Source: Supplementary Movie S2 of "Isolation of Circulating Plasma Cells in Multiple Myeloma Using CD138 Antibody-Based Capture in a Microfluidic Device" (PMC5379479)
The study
The authors coat herringbone-grooved microchannels (PDMS on glass) with antibody against CD138, a plasma cell surface marker, pass blood or bone marrow through them, and test whether plasma cells bind to the walls.

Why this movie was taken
It is part of testing whether blood should be pre-processed. RPMI-8226 human myeloma cells, pre-labelled with CellTracker green, were spiked into healthy donor whole blood; the mononuclear layer was taken after Ficoll density-gradient fractionation, resuspended in buffer and injected. The sample therefore contains spiked plasma cells and other blood cells. Stated conditions for spiked blood: 20 µg/mL antibody, 20 µL/min. Single greyscale view of part of one channel; the angled bands are the herringbone pattern (grooves at 45° to the channel axis, in the channel's upper surface; channel 900 µm wide). The label is fluorescent, so labelled cells should look bright; the exact illumination is not stated. No clock or scale bar; frame interval and flow direction in the view are not given.

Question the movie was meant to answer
How do the labelled plasma cells and the other blood cells behave in the antibody-coated channel under flow?

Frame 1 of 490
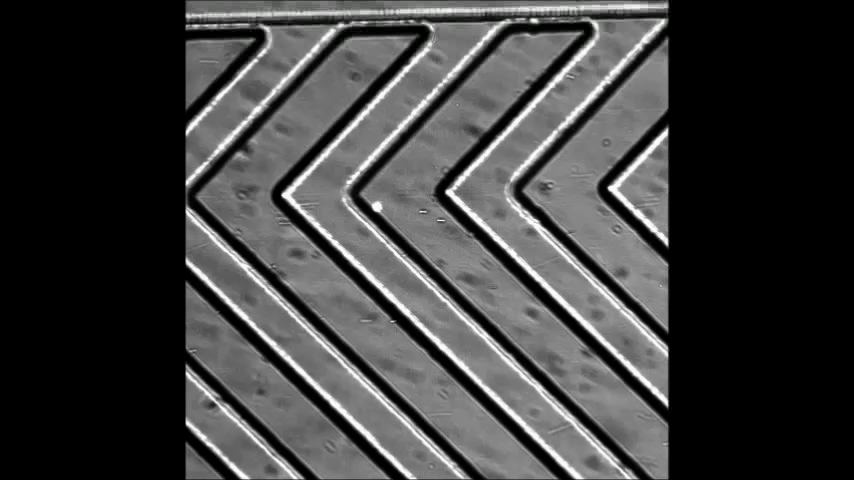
The system is a captured-or-carried contest: CD138 (syndecan-1), a heparan sulfate proteoglycan abundant on myeloma cells, can tether an RPMI-8226 cell to the antibody-coated wall if enough bonds form before flow pulls the cell past. In other herringbone devices, the grooves stir the stream sideways and up and down, so cells meet walls more often than in smooth laminar flow. The companions are healthy-donor mononuclear cells, mainly lymphocytes and monocytes, with perhaps some leftover red cells and platelets; most lack CD138 and should touch the wall without holding. The test is whether myeloma cells arrest while these others pass.

The channel is already carrying cells. Short streaks, nearly parallel to the side wall, are probably cells or small particles moving during the exposure, though one frame cannot give their direction. One compact, very bright round body beside a groove bend, just inside the chevron, is the best candidate for a CellTracker-loaded myeloma cell. Its unsmeared outline suggests it is slow or stopped, but binding must be shown by its staying put. Several dim ring-like bodies also look sharp and may be unlabelled cells resting on a surface, while the diffuse dark patches may be out-of-focus cells or surface deposits. No specific capture is established yet.

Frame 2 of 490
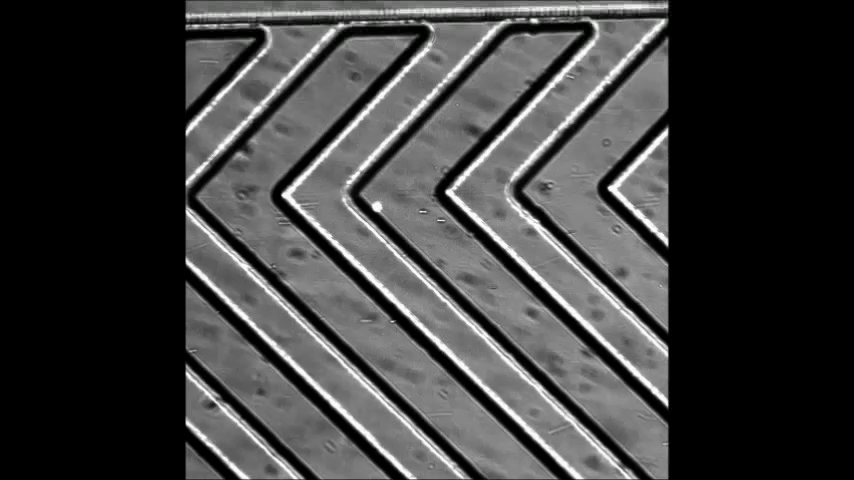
The system cannot be said to have done anything yet: this is almost certainly the same recorded moment shown again, since not one streak, ring-like cell or dark patch has changed place. Cells driven by flow would not all hold still together and then be sharp in the same spots, so the unchanged scene carries no information about movement. The bright candidate myeloma cell is beside the groove bend as before, but its staying there is not evidence of attachment, because the fluid has had no recorded time to pull on it.

The same caution applies to the other cells. The short streaks may still be cells blurred by motion, and the sharp ring-like bodies may be moving or resting; neither reading is weakened here. A faint dark body in the groove near the side wall looks slightly more distinct only because the repeated image is rendered more finely, so it is not a cell arriving. No passage, arrest or release can be judged until the picture truly changes.

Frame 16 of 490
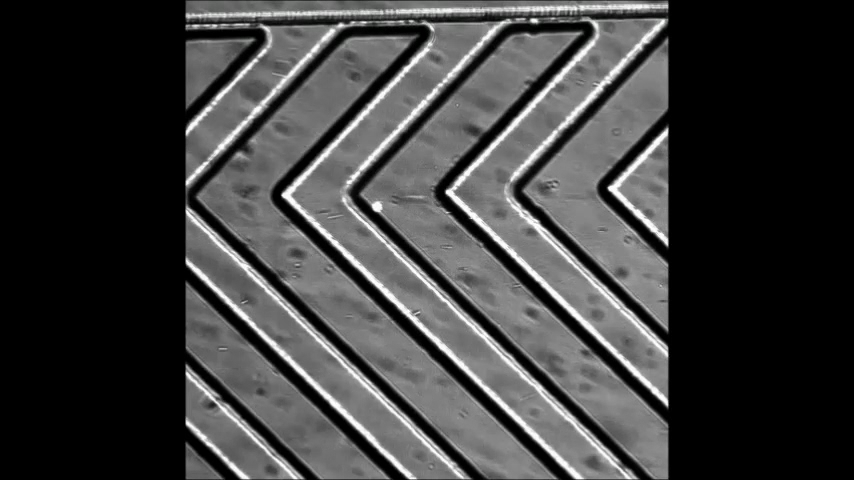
The channel is sorting its contents by how they move: the bright candidate myeloma cell holds beside the groove bend while other cells pass, which is the first real evidence that it resists the flow. The short streaks have changed position throughout, so they are probably moving cells blurred during exposure.

Two unlabelled ring-like cells creep away from the bends at about 45°, one toward the side wall and one the opposite way. They seem to follow fluid in or near the grooves, slowly enough to stay sharp. Many streaks instead tilt inward toward the line of bends, which would fit cells in the faster return flow. Herringbone devices are known to produce such counter-rotating circulation, which brings cells against the walls.

The bright cell's resistance to this flow makes attachment more likely, but CD138 specificity remains unproven. The diffuse dark patches and a few small rings also stay put, so other material is stuck too.

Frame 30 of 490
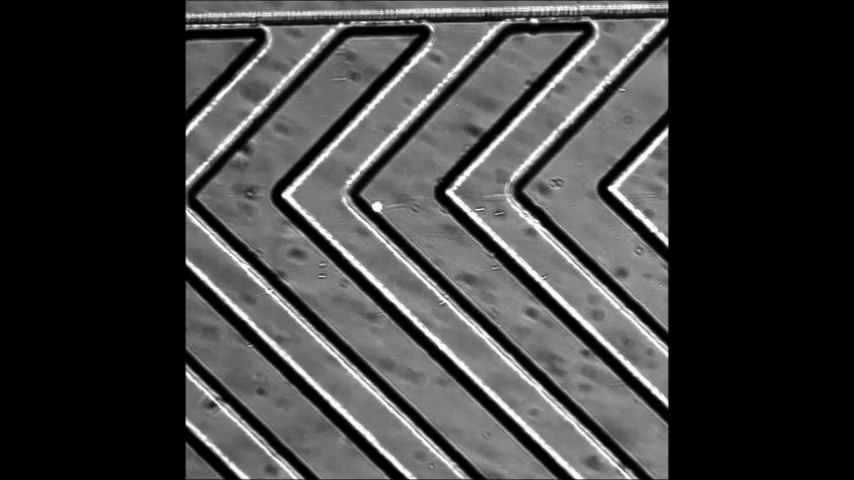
The bright candidate myeloma cell still holds beside the bend while the flow carries other cells past it, so firm attachment is more likely, though what holds it is unproven. A thin curved line beside it appears only now; a fast cell passing during the exposure explains it better than a membrane tether.

The other cells show that flow differs with depth. Single unlabelled ring-like cells keep sliding away from the bends along the wide bands, toward the side wall on one side and the opposite way on the other, so these bands are probably the grooves. In one band, two small bodies instead travel nearly along the channel axis, toward the open side of the chevrons, probably at another depth. This suggests downstream is that way.

A small cluster near a bend also creeps away from a dark patch that stays put. These cells move without lasting arrest, and no new capture is visible.

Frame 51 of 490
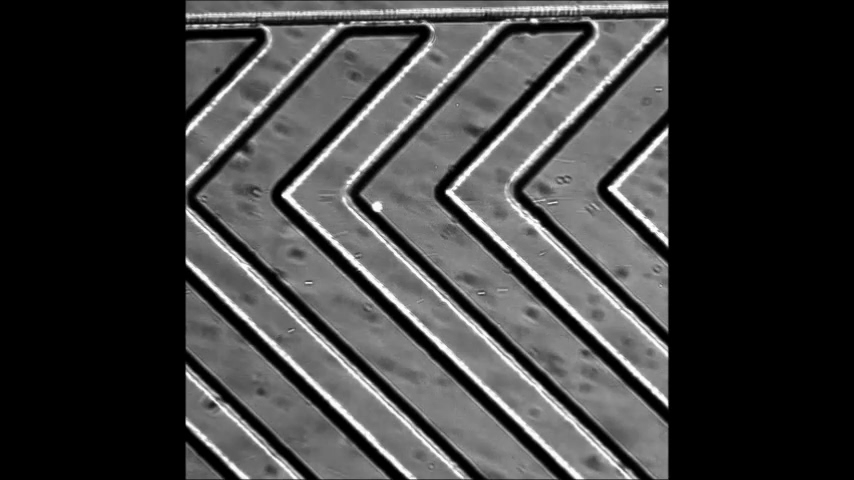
The herringbone is turning cells over in two layers while holding almost none of them. The unlabelled ring-like cells keep drifting outward along the wide bands, diverging from the bends toward both sides of the channel. Many fast cells, smeared into short streaks, cross the ridges toward the open side of the chevrons and slant inward. Where streaks can be matched between moments, they advance that way, supporting it as downstream, although repeated images make speeds unreliable. The paired lines are probably the two edges of a ring-like cell blurred by motion. Together this fits a slow outward flow in the grooves and faster return flow below.

The small cluster near a bend advances only about a quarter as far as the ring cells. Flow dividing at the bend could slow it, or brief wall contacts could drag on it; neither is proven, but it is not arrested.

The bright candidate myeloma cell has not moved at all, so it resists what carries the others. No new capture or release is visible.

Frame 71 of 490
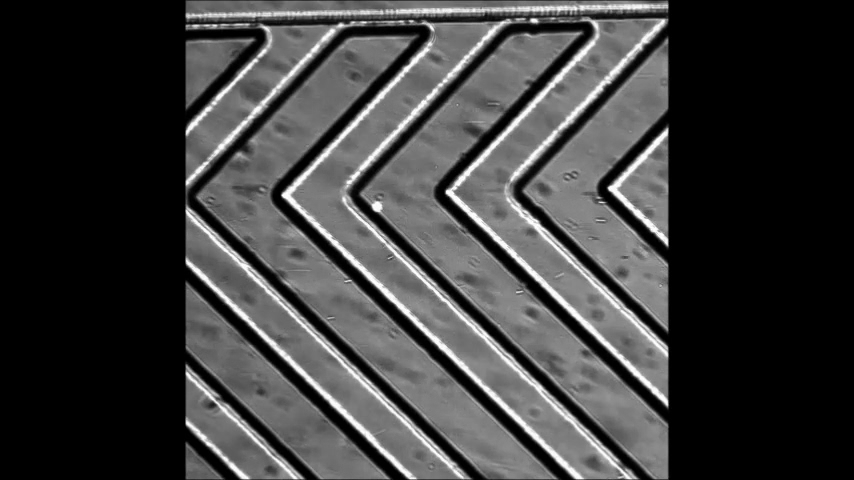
The herringbone splits its stream at each bend, and cells slow there before the groove arms carry them outward. The paired ring-like cells, the ring cell at the next bend upstream and the small cluster all creep only slightly downstream. Ring cells already in the arms travel several times farther at about 45°. Because different cells slow alike, divided groove flow now explains the cluster's lag better than wall drag. The pair stays together and tilts as it drifts, like a loose doublet turning in the flow.

The bright candidate myeloma cell stays fixed while an unlabelled ring cell emerges from the bend right beside it. Since it sits in a slow zone, its hold is a milder test of bond strength than I implied, though its neighbour's appearance suggests fluid still moves there.

Streaks that can be matched advance only modestly farther than the ring cells in the arms, so my "fast" versus "slow" layers were overstated, unless those matches are wrong. No new arrest is clear.

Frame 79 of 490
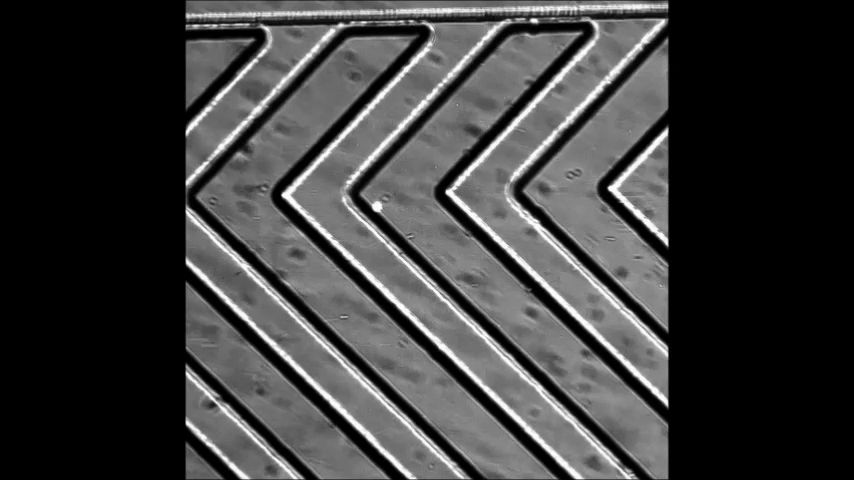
The candidate myeloma cell is holding against fluid that is clearly moving beside it. The unlabelled ring cell that emerged at its bend has slid a little over half a cell width downstream, passing within roughly a cell diameter, while the bright cell has not shifted. That strengthens attachment over resting in stagnant fluid, although the two could lie at different depths and CD138 specificity is still untested.

The neighbour moves about one and a half times as far as the doublet and twice as far as the cluster or ring cell at other bends, so the slow zones are not equally slow. A ring cell in a groove arm goes two to three times farther still, outward at about 45°, and the doublet remains joined.

Several streaks on the line of bends and beside it keep their rows and spacing while advancing about one and a half to two ring-cell widths, more than their own length. They are therefore probably the same cells seen one step later, moving only somewhat faster than the arm cells, so a faster layer is plausible but its lead is modest here. No new arrest is visible.

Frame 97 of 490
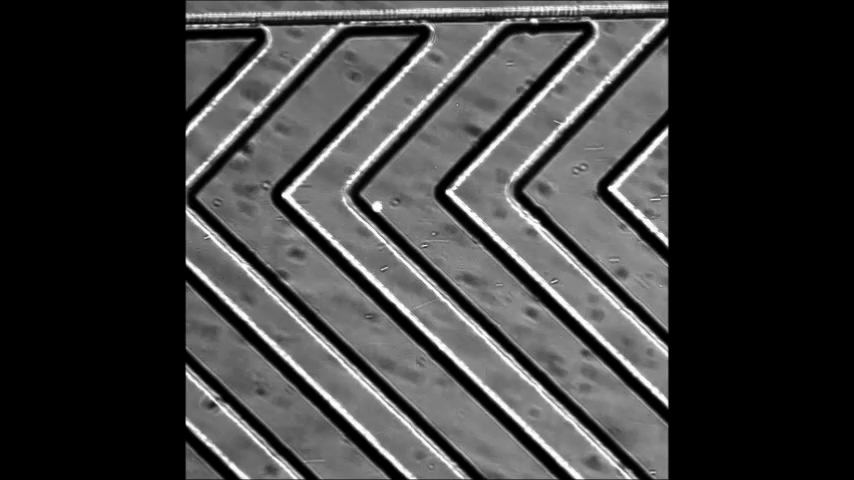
The groove flow keeps pulling the neighbouring ring cell away while the candidate myeloma cell does not shift. The neighbour has moved about another cell width downstream, so the gap between them is widening. Neither this ring cell nor the joined doublet lingers at the wall, and a ring cell in the groove arm slides more than twice as far as either, outward at about 45°.

Several short streaks can be followed: they advance downstream in fairly even steps, and the tilted ones slip inward along their own long axis. A body that always points along its own path is best read as a cell smeared by its motion during the exposure, its bright centre leaving a line with dark flanks. A flat cell such as a red cell seen edge-on could also look narrow, but it would have no need to stay aligned with its path. The longer, fainter lines that appear without a match are then probably cells moving faster still, at another depth.

No new arrest or release is visible.

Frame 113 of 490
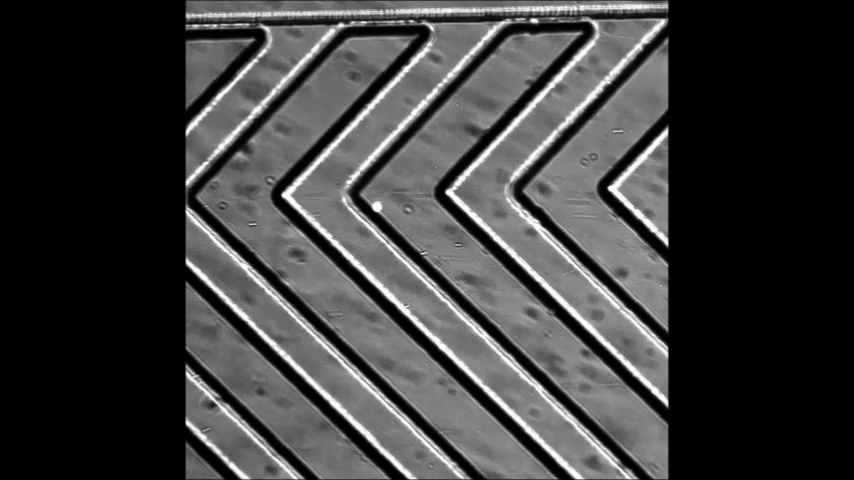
The groove arms are now taking hold of the loose doublet: it leaves its slow path at the bend and drifts downstream and toward the side wall, while the gap between its two ring-like cells widens slightly. Diverging flow would separate weakly joined or merely neighbouring cells this way, so a firm aggregate is unlikely. In an arm on the other side of the bends, a ring-cell pair slides about three times farther, outward at 45°.

The candidate myeloma cell still holds as its neighbour moves roughly another one and a half cell widths away. Continued attachment is supported, but CD138 specificity is not.

One streak advances inward across a ridge, then turns toward the channel axis as its path does. That alignment fits motion blur better than an edge-on red cell. Longer, fainter paired lines now appear downstream of several bends, probably faster, more smeared cells at another depth. No new arrest is visible.

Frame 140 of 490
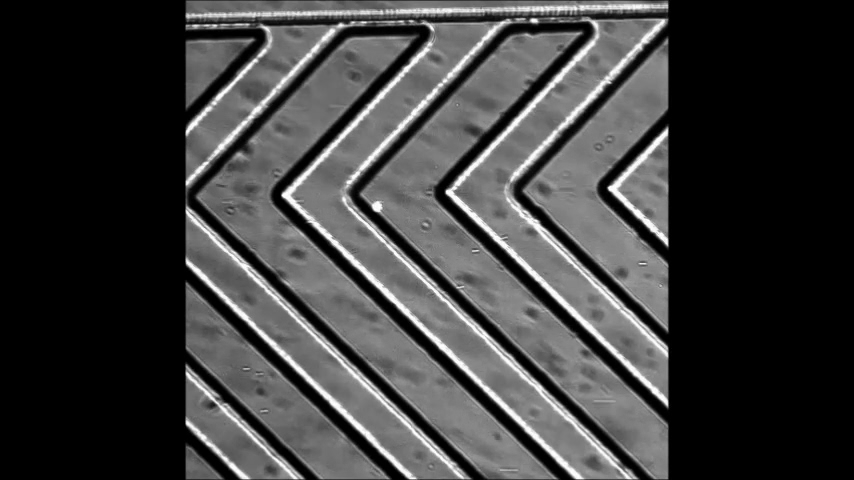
The groove arms have now captured the flow paths of both slow groups at the bends. The ring cell beside the candidate myeloma cell, which had been creeping downstream, turns outward at about 45° along its arm. The doublet slides the opposite way, toward the side wall, at a similar pace. Its two cells move farther apart and line up more with the groove, supporting neighbours spread by diverging flow over a bonded aggregate.

The candidate myeloma cell has not shifted, so attachment remains likely and its molecular basis unproven.

Short streaks cross the ridges inward and turn toward the axis, covering roughly twice the ring cells' distance, which supports faster return flow at another depth. They are narrower than a ring cell's full outline, probably because the bright centre of a cell smears into a thin line while its dark rim fades into the flanks; a thin cell could add to this. The longer, transient lines fit the same blur in faster cells. No new arrest or release is visible.

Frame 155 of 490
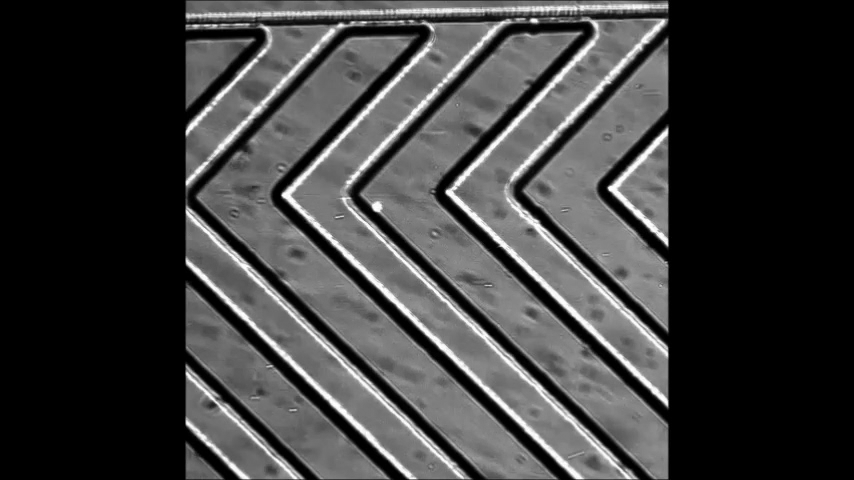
The groove arms are now simply transporting cells rather than separating them. The former doublet slides about 45° outward toward the side wall, and both cells move the same distance, so the gap that opened near the bend stops growing. This suggests that stretching is concentrated where the groove flow divides. With about a cell's width of open space between them, they are probably neighbours carried in parallel. The ring cell that left the candidate myeloma cell travels a similar distance down the opposite arm, while ring cells still near the upstream bends move only about half as far.

Short streaks advance about twice as far as the cells in the arms, and one crosses a groove edge toward the line of bends, again supporting return flow at another depth.

The candidate myeloma cell has not moved, so attachment remains likely. It looks larger than the ring cells, as a myeloma cell should beside small blood cells, though glare may enlarge it. No new arrest or release is visible.

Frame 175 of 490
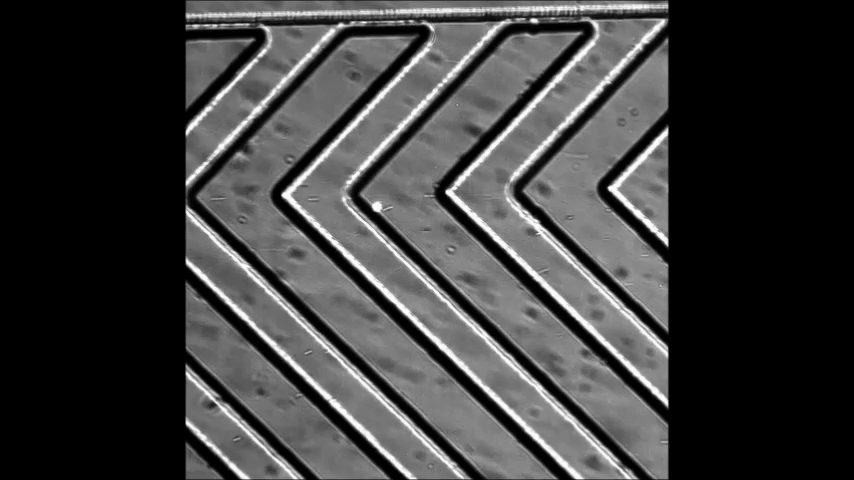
The groove arms keep ferrying unlabelled ring-like cells outward, while cells nearer the bends lag. The former doublet and the ring cell that left the candidate myeloma cell slide similar distances at about 45° in opposite directions. Ring cells beside the upstream bends cover roughly half as far, already turning into their own arms. The doublet's spacing hardly changes, so its cells are still carried in parallel.

The streaks travel about twice as far as the arm cells, moving inward across the ridges or along the axis once near the line of bends. One looks shorter and darker after crossing a groove edge, and another dims and then sharpens. Tumbling red cell discs could do this, as could drift through focus; steady motion blur explains it less well.

The candidate myeloma cell remains fixed even as a streak appears right beside it, probably a cell passing at another depth. Attachment stays likely, CD138 specificity untested, and no new arrest or release is visible.

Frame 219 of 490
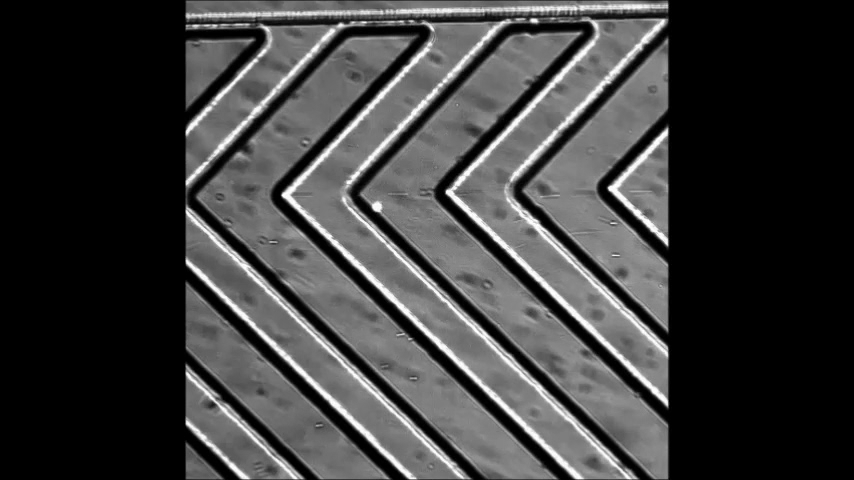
The herringbone keeps circulating unlabelled cells past a myeloma candidate that does not yield. The streak seen beside the bright cell swings from a slant to the channel axis and slips away downstream, so that cell passed without joining or dislodging it. Attachment is better supported by this repeated passage, though CD138 specificity is still untested.

The ring cell that left its side slides on at about 45° past a fixed dark patch without sticking. The former doublet keeps its spacing down the opposite arm, while ring cells nearer the upstream bends again travel about half as far.

Streaks in the ridge and groove regions go about twice as far as arm cells, and those along the line of bends go somewhat farther still. There, one smeared dark pair becomes compact as it nears the next bend, and new ring cells appear at the upstream bend. Inward flow probably rises into the grooves at the bends, slowing cells and changing their focus before the arms carry them outward. No new arrest or release is visible.

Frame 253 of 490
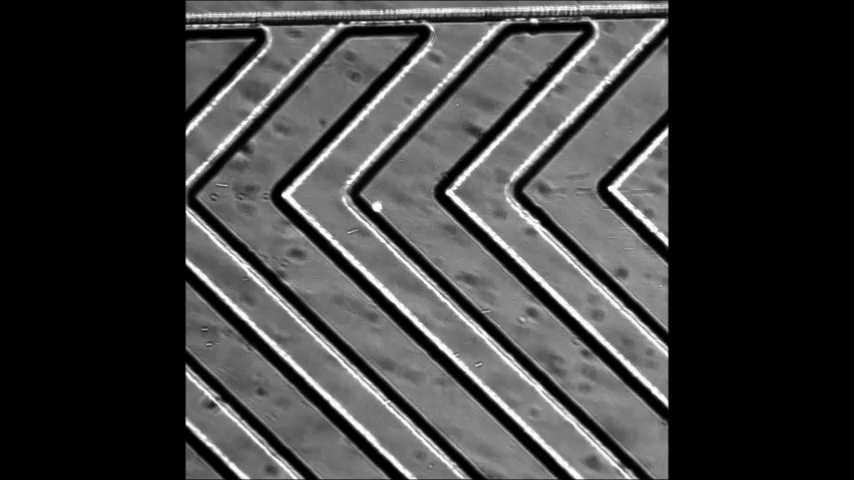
The herringbone sorts passing cells by how close they lie to the dividing line of its flow, while the candidate myeloma cell stays exactly in place. Near the upstream bend, one ring-like cell and another behind it creep straight along the line of bends in even steps, keeping their spacing. Ring cells already off that line slide outward at about 45°, and the one that left the candidate myeloma cell has gone farthest. Being on the line probably delays entry into an arm, so my earlier picture of cells being taken outward soon after each bend was too general.

A streak beside the ring cells covers about two and a half times their distance. It runs along the axis below the wide groove, then slants inward once under the ridge, so its heading changes with the wall above it. This supports grooves locally steering a faster layer.

One ring cell passes close to a fixed dark patch without sticking. Attachment of the candidate remains likely, CD138 specificity untested, and no new arrest or release is visible.

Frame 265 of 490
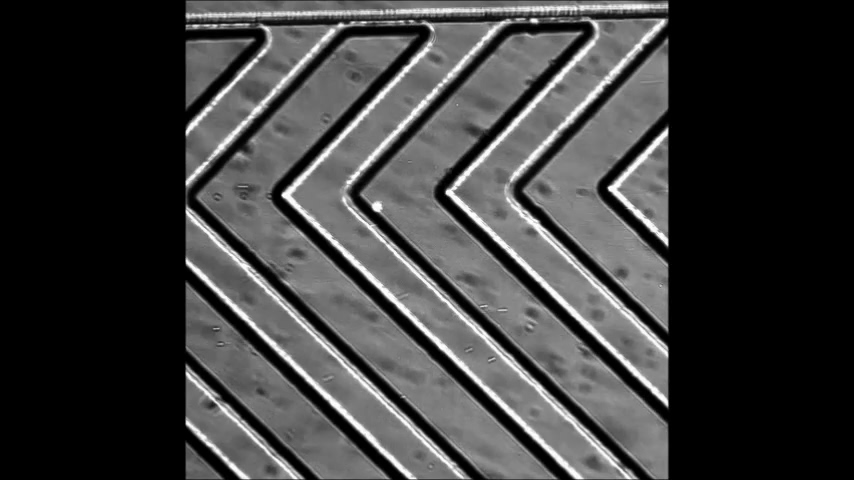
The grooves slow cells most on the dividing line of the flow, while cells at another depth run straight past them. Near the upstream bend, two unlabelled ring-like cells creep downstream with almost unchanged spacing. A streak just beside them covers roughly six times their distance, so the ratio of about two and a half in my last note was not a general one. Streaks farther from the bends advance only a little over half as far as this one, so probably speed depends on both depth and position across the channel.

In the arm toward the side wall, one outward-sliding body changes from a small dark spot to a clear ring. A thin cell turning face-on could do this, as could drift into focus. Near a downstream bend, longer faint lines give way to one compact body, possibly a cell slowing as it rises into the groove.

Another streak slants past the candidate myeloma cell, within about two of its diameters, yet the candidate holds. Attachment remains likely, its CD138 specificity unproven, and no new arrest is visible.

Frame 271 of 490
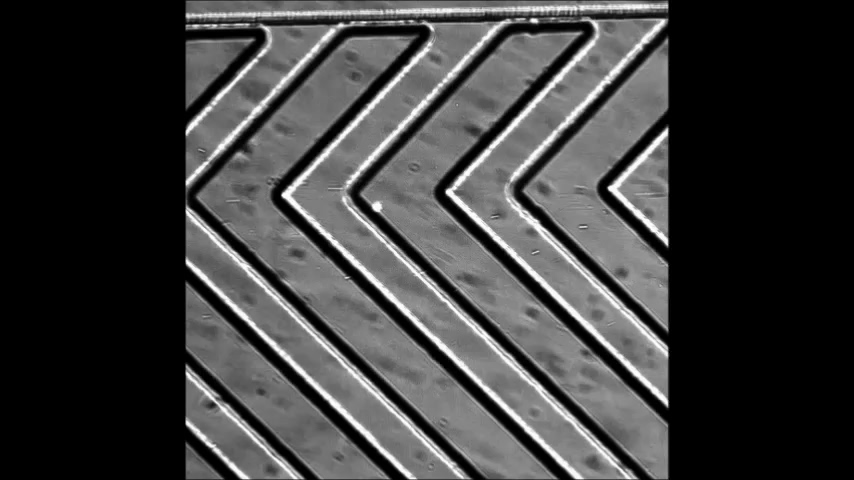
The recording is interrupted here: the view is blank just after frame 265 and returns at frame 271 with the moving cells replaced almost completely, while the candidate myeloma cell remains in exactly the same place. The two slow ring-like cells at the upstream bend are gone, a different ring-cell pair sits beside the next bend, and a single ring cell has appeared in the arm near the candidate. Slow cells moved only modestly over longer stretches before, so more flow has passed than the few blank frames would allow; the missing time is unknown and cells cannot be paired across it. Over that unrecorded time the candidate has resisted flow, or at least has not been displaced, which strengthens attachment. The diffuse dark patches persist too, so endurance still doesn't show CD138 specificity.

Streaks on the line of bends are now nearly twice as long as the slanted ones farther out. Because streaks near that line moved faster before, motion blur probably contributes to their length, so edge-on red cell discs alone look less sufficient. No new arrest is established.

